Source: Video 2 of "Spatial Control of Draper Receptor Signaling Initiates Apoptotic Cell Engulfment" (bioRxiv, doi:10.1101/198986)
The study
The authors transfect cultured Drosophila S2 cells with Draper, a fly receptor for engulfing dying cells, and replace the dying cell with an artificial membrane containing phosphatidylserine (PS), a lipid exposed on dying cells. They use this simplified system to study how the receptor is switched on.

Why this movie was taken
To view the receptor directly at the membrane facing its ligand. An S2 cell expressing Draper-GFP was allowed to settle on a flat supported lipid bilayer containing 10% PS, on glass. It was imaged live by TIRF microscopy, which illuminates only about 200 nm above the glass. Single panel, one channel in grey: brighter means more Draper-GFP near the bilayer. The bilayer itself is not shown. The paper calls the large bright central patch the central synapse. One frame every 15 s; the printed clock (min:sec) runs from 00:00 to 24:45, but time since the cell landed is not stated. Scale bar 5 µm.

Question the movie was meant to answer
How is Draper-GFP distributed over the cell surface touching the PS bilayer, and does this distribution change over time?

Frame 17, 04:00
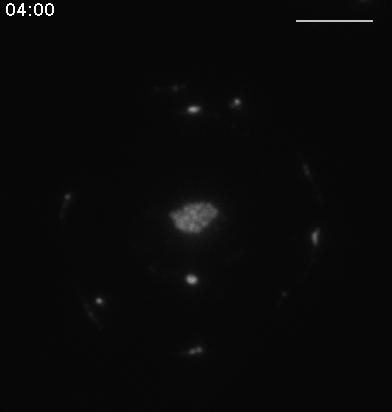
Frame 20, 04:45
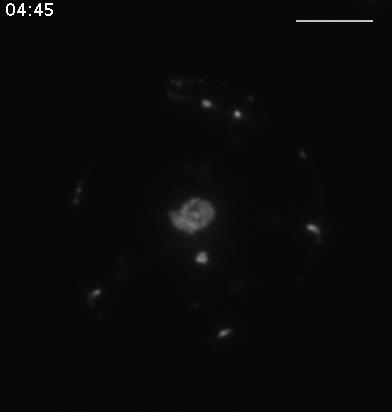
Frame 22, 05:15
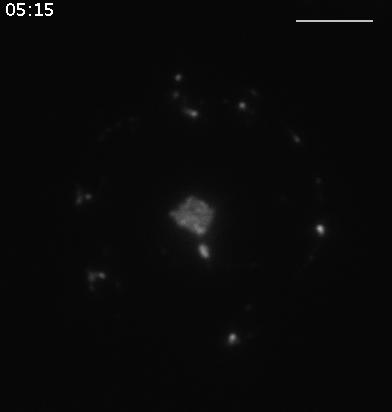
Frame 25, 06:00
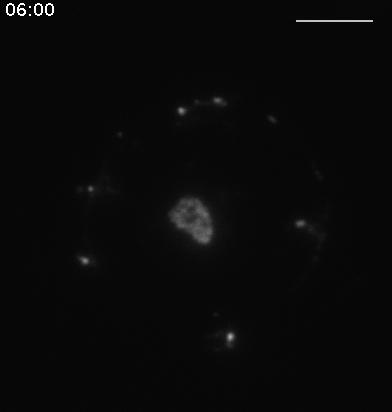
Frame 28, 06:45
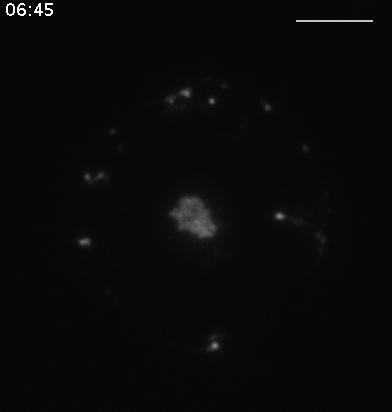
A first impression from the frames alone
Synapse extends toward an inbound cluster before contact. Frames: as the cluster slows and elongates, the patch forms a bright corner facing it (05:15) while a dark gap of about 0.6 µm remains, then fusion follows. Inference: two receptor-rich contacts may attract across the gap through membrane bending or tension between adhesion zones, or through an unseen dilute receptor or actin bridge. Adhesive patches are known to attract through membrane deformation in model membranes. This would provide a short-range capture step distinct from long-range transport.

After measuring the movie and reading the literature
Receptor patch corner before docking: probably chance wobble
In one docking the central receptor patch did push out a corner toward an arriving cluster before they touched, but the edge moved toward the cluster in only 5 of 10 dockings of this cell and similar pushes occur where no cluster was detected, so attraction across the gap is not supported, though not excluded.

When a fly cell settles on a membrane carrying phosphatidylserine, its Draper receptors gather in a central patch, and small clusters flow inward and fuse with it. The first reader saw the patch put out a corner toward one incoming cluster just before fusion, and proposed attraction across the gap. Membrane shape, actin in the same cell and faster imaging would be needed to test that cause; none is available.

The event is real. Between 05:00 and 05:15 (frames 21 and 22) the patch edge advanced 5.5 px, or 0.36 µm, toward the cluster, while a gap of 5 px (0.33 µm) remained. Spill of light cannot make it: a copied cluster shifted the edge by at most about 0.9 px. The gap held no signal beyond the two halos, and the patch gained no intensity.

Attraction as a general docking step is not supported. In ten dockings of this cell the edge moved toward the cluster in 5 of 10 and was flat or moved back in 5 of 10, once by 3.7 px; the median was +0.35 px over one frame and -0.25 px over three. No corner index of the ten passed the cargo-free 95th percentile. Advances of at least 5 px in directions without a detected cluster occur somewhere on the outline in 8 of 96 frames.

Some measurements point the other way. The event is at the 99.6th percentile for a single direction, its tip is aimed within about 5° of the cluster, and 3 of 10 advances exceed the cargo-free 95th percentile, more than the 0.5 expected. One of these is the selected event and one has a hand-placed cluster. The pooled one-frame test gives p=0.043, but 0.238 without the selected event. In Video 3, 7 of 9 clean cases moved outward at one threshold, about 0.06 µm on average after setting aside one probable merger; the effect was absent at a higher threshold with very few cases. Video 4 is too slow for dockings but shows an actin-rich collar round the patch, a possible but untested driver of the restless outline.

The paper shows this movie's first docking in Fig. 2A and states that clusters flow inward and fuse; in the passages read it does not discuss patch shape before docking. Figs 3 and 4 were not opened. The nearest work opened describes B-cell receptor clusters merging into a centre with Arp2/3.

I conclude that this is a genuine shape change that most likely faced the cluster by chance (about 70%). A weak, occasional or very fast reach remains possible.

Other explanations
1. Attraction through membrane bending, tension or a receptor bridge (about 10%). For: timing and aim of this corner, 3 of 10 large advances, small Video 3 shift at one threshold. Against: 5 of 10 flat or backward including -3.7 px at frame 79; no fluorescence above summed halos. Inference: bending fields usually act over less than 0.33 µm. Untested: membrane shape.
2. Local actin structure linking cluster and patch, or moving both (about 15%). For: Video 4 shows Lifeact signal round the patch and along inbound tracks; large motions of either sign near some clusters (4 of 10 outside the central 90%). Untested: no actin channel in this movie.
3. Blur of two neighbouring objects (under 2%). Against: transplant moved the edge at most about 0.9 px.
4. A dim fragment landing just before the main cluster (a few per cent). For: a small satellite precedes the large cluster at frame 5 and a tiny feature lies in the gap at frame 21. Against: patch intensity did not rise at frame 22.

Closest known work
Nearest opened: PMC6591008 (passages): B-cell receptor microclusters move inward and merge into a cSMAC, needing Arp2/3. Same: clusters merging at a centre. Differs: passages read do not measure the centre's edge before contact.
PMC4789268 (passages): Fc-gamma receptor microclusters on bilayers travel from the leading edge to a synapse-like centre. Same geometry; no reach described in passages read.
PMC12936205 (passages): outward microcluster motion guided by actin waves in primary T cells. Concerns clusters, not the edge of the central patch.
PMC4028615 (passages): theory and model membranes in which membrane deformation yields attraction and microdomains. Supports the lead in principle; no docking in a living cell in passages read.
PMC3157351 (search result only): adhesion-domain line tension.
What would be left as new is a pre-contact reach by the patch, which these data do not establish.

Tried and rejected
Tests that could not be run: membrane shape, F-actin in the same cell, faster imaging, more cells (one Draper-only movie).
- Halo crosstalk: rejected by transplant.
- Receptor bridge in the gap: not visible above summed halos.
- My earlier argument that the corner was aimed at 60° and missed the cluster at 74° is withdrawn: angles were sampled every 20°, and the tip lies within about 5° of the cluster.
- Pooled tests: one frame p=0.043 (0.238 without the event; 0.115 higher level); two frames 0.153; three frames 0.487; corner 0.244. Samples from neighbouring angles and frames are not independent, so all p values are nominal.
- Video 3 nominal p=0.0 at threshold 110 is dominated by one 6.7 px case (frame 12, 22°), probably an arriving cluster joining the outline. The other eight clean cases average about 0.43 px (0.06 µm), still above the null (spread 0.52 px, roughly 2 standard errors). At threshold 140: n=4, p=0.35; clean n=2, p=0.29. Its display is clipped early, and cases share few frames.
- Two scripts stopped on errors; a check is the rerun.
- Corners after docking (frames 10, 24-26, 80) are clear but are not reach before contact.

